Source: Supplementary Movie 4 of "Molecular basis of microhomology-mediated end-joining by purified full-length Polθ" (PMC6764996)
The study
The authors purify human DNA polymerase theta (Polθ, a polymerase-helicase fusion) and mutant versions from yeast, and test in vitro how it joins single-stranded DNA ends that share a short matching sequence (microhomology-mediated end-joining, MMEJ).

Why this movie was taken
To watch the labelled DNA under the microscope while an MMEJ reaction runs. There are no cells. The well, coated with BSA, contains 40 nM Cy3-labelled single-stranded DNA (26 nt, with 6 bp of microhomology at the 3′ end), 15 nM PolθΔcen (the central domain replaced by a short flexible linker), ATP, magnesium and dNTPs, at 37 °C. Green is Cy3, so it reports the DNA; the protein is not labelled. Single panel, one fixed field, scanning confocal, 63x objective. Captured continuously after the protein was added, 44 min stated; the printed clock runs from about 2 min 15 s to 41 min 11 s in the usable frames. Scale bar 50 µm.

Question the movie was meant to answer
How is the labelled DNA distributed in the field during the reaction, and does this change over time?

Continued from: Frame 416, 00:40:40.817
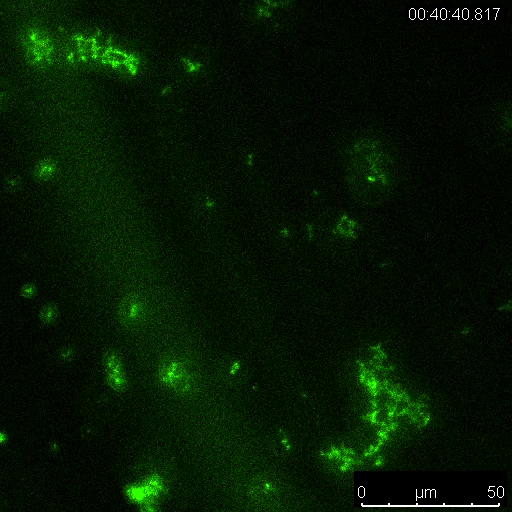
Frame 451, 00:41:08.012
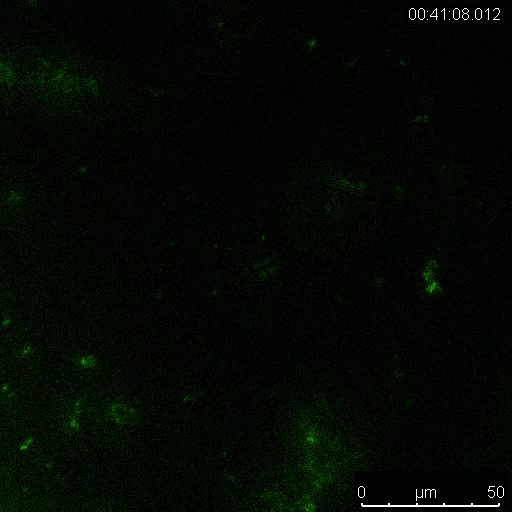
The PolθΔcen–DNA networks are leaving the optical section, and the detected Cy3 signal is falling throughout the field; together these explain the fading better than DNA release does. The largest network blurs and dims but keeps its broad outline while drifting about 30 µm (1.1 µm/s, slightly faster than before). Two downstream clumps first sharpen into a short chain and an open loop, then fade, as bodies crossing the focal plane would.

Defocus alone cannot be the cause. Sharp newcomers from upstream are far below the brightness of sharp assemblies a minute ago, and the darkest areas fall to about a quarter of their earlier level, so the surroundings darken by more than the departing haze. Bleaching of networks that stayed in view does not easily explain dim newcomers, so weaker excitation or collection of light probably contributes. Released DNA would tend to brighten the surroundings instead.

The newcomers, a thin chain and a clump about 12 µm long, travel at roughly 2.5–3 µm/s, outpacing the blurred networks. Earlier the focused clumps were the slow ones, so the section probably now lies in a faster layer, perhaps farther from the glass.

The largest network and its neighbour reach the edge of view too blurred to settle whether they are joined. End joining itself was never visible here.

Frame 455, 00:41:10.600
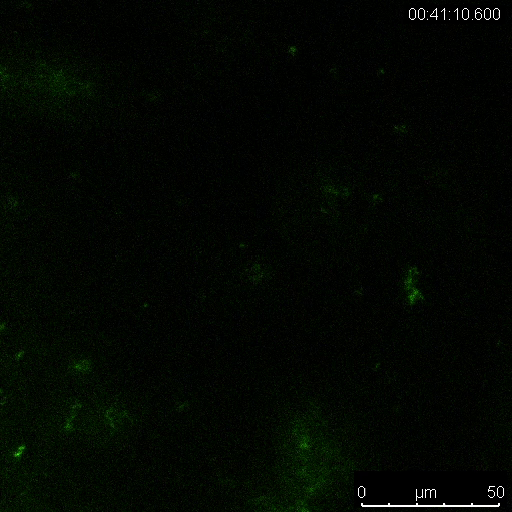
The PolθΔcen–DNA assemblies end the movie as intact bodies in sheared flow, with no visible joining or break-up in these 2.6 s. The upstream clump, about 12–14 µm long, travels some 7.5 µm (2.9 µm/s) and keeps its bent outline. Several specks and the thin chain move at about 2.5–3.2 µm/s, while blurred networks near the edges manage about 0.9–1.3 µm/s.

One sharp rod downstream also moves slowly, at about 1.5 µm/s, so focus and speed are not tightly coupled; I tied the section too simply to one fast layer in the last note. It probably spans several speeds.

Downstream, separate spots resolve into a continuous chain about 8 µm long while a compact clump blurs, as bodies turning or changing depth would.

Overall, Cy3-DNA was clustered from the first usable frame, and the clusters very probably grew into open, gel-like networks by 40 min. Whether their ends were joined needs a biochemical readout.

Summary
Polθ can hold two single-stranded DNA overhangs together, let a short matching sequence pair, and extend the paired ends. Here, many Cy3-DNA molecules were gathered into shared assemblies. Unlabelled PolθΔcen is probably the scaffold, since the study reports gel-like Polθ complexes that accumulate DNA. By 2 min 2 s the DNA was already in specks and branched clumps a few micrometres across. A current carried them through the optical slice at about 12–15 µm/s, mostly as intact bodies, and had turned by about a right angle between 9 and 14 min. At 7.5–15.6 min, lobed clumps of 5–10 µm mixed with specks, and some chains reached about 18 µm; numbers swung with patchy sampling, but the typical assembly was larger at 15 min (2.8 µm) than at 8 min (2.1 µm). By 39 min 54 s the current had nearly stopped and branched networks spanned up to about 45 µm, so growth by sticking is very probable, although much of it fell in a 24-minute gap. Over the next minute these networks kept their shapes and showed open strands. By 41 min they dimmed, partly by leaving focus and partly because detected signal fell across the field, through bleaching or weaker excitation or collection of light.

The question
The movie answers this partly. Much of the DNA is clustered, not evenly dispersed, from the first frame at 2 min 2 s. Its distribution changes from many small particles (about 2 min) through fewer, larger clumps (7 min 33 s) to extensive networks (39 min 54 s to 40 min 40 s). The trend is not smooth: flow replaces the sample, focus varies and long intervals lack usable frames. A few pairs came into apparent contact (2 min 47–55 s, 14 min 39–47 s), but a tumbling pair or overlap in depth would look the same, and one group that overlapped at 8 min parted again, so I saw no secure fusion. The dimming at 41 min is not good evidence of dispersal, because the dark areas dimmed too. The movie shows neither the start of clustering nor a protein-free control, and it cannot report end joining or the fraction of DNA left dispersed.

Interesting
1. Late networks are open and beaded, with strands of about 1–2 µm, near the size of early specks (40 min 20–41 s). Specks may form first, then stick. I am fairly confident of the architecture, less of the sequence or of how far pieces rearrange: one dense clump shortened from about 11 to 8.5 µm in 5 s at 14 min 21 s, and Supplementary Movie 3, which shows the same clump at matching clock times, follows another branched one becoming rounder at 27 min. Tumbling could explain both. Volume imaging would separate tumbling from compaction; mixing preformed clusters in two dye colours, plus photobleaching recovery, would test joining and exchange.

2. The early surroundings look dark although DNA outnumbers protein (40 versus 15 nM). In Supplementary Movie 2 (100 nM DNA, room temperature) the surroundings start visibly bright and darken within about 2.5 min as particles pass, which suggests that dispersed DNA can be detected and is taken up. Each PolθΔcen may gather several DNAs, though a dilute remainder could still be missed. Pelleting the clusters and measuring DNA and protein in each fraction would tell. Omitting protein, ATP, dNTPs or microhomology would show what clustering needs.

3. From 39 min 54 s the surroundings are brighter and unbroken, parallel haze bands pass at 4–5 µm/s, faster than the networks. They could be dispersed DNA drawn into streaks, large distant aggregates or optical fringes; I cannot choose. Fast z-stacks and a dye-free well would separate out-of-focus bodies and optical effects, and fluorescence correlation spectroscopy would detect free oligonucleotides.

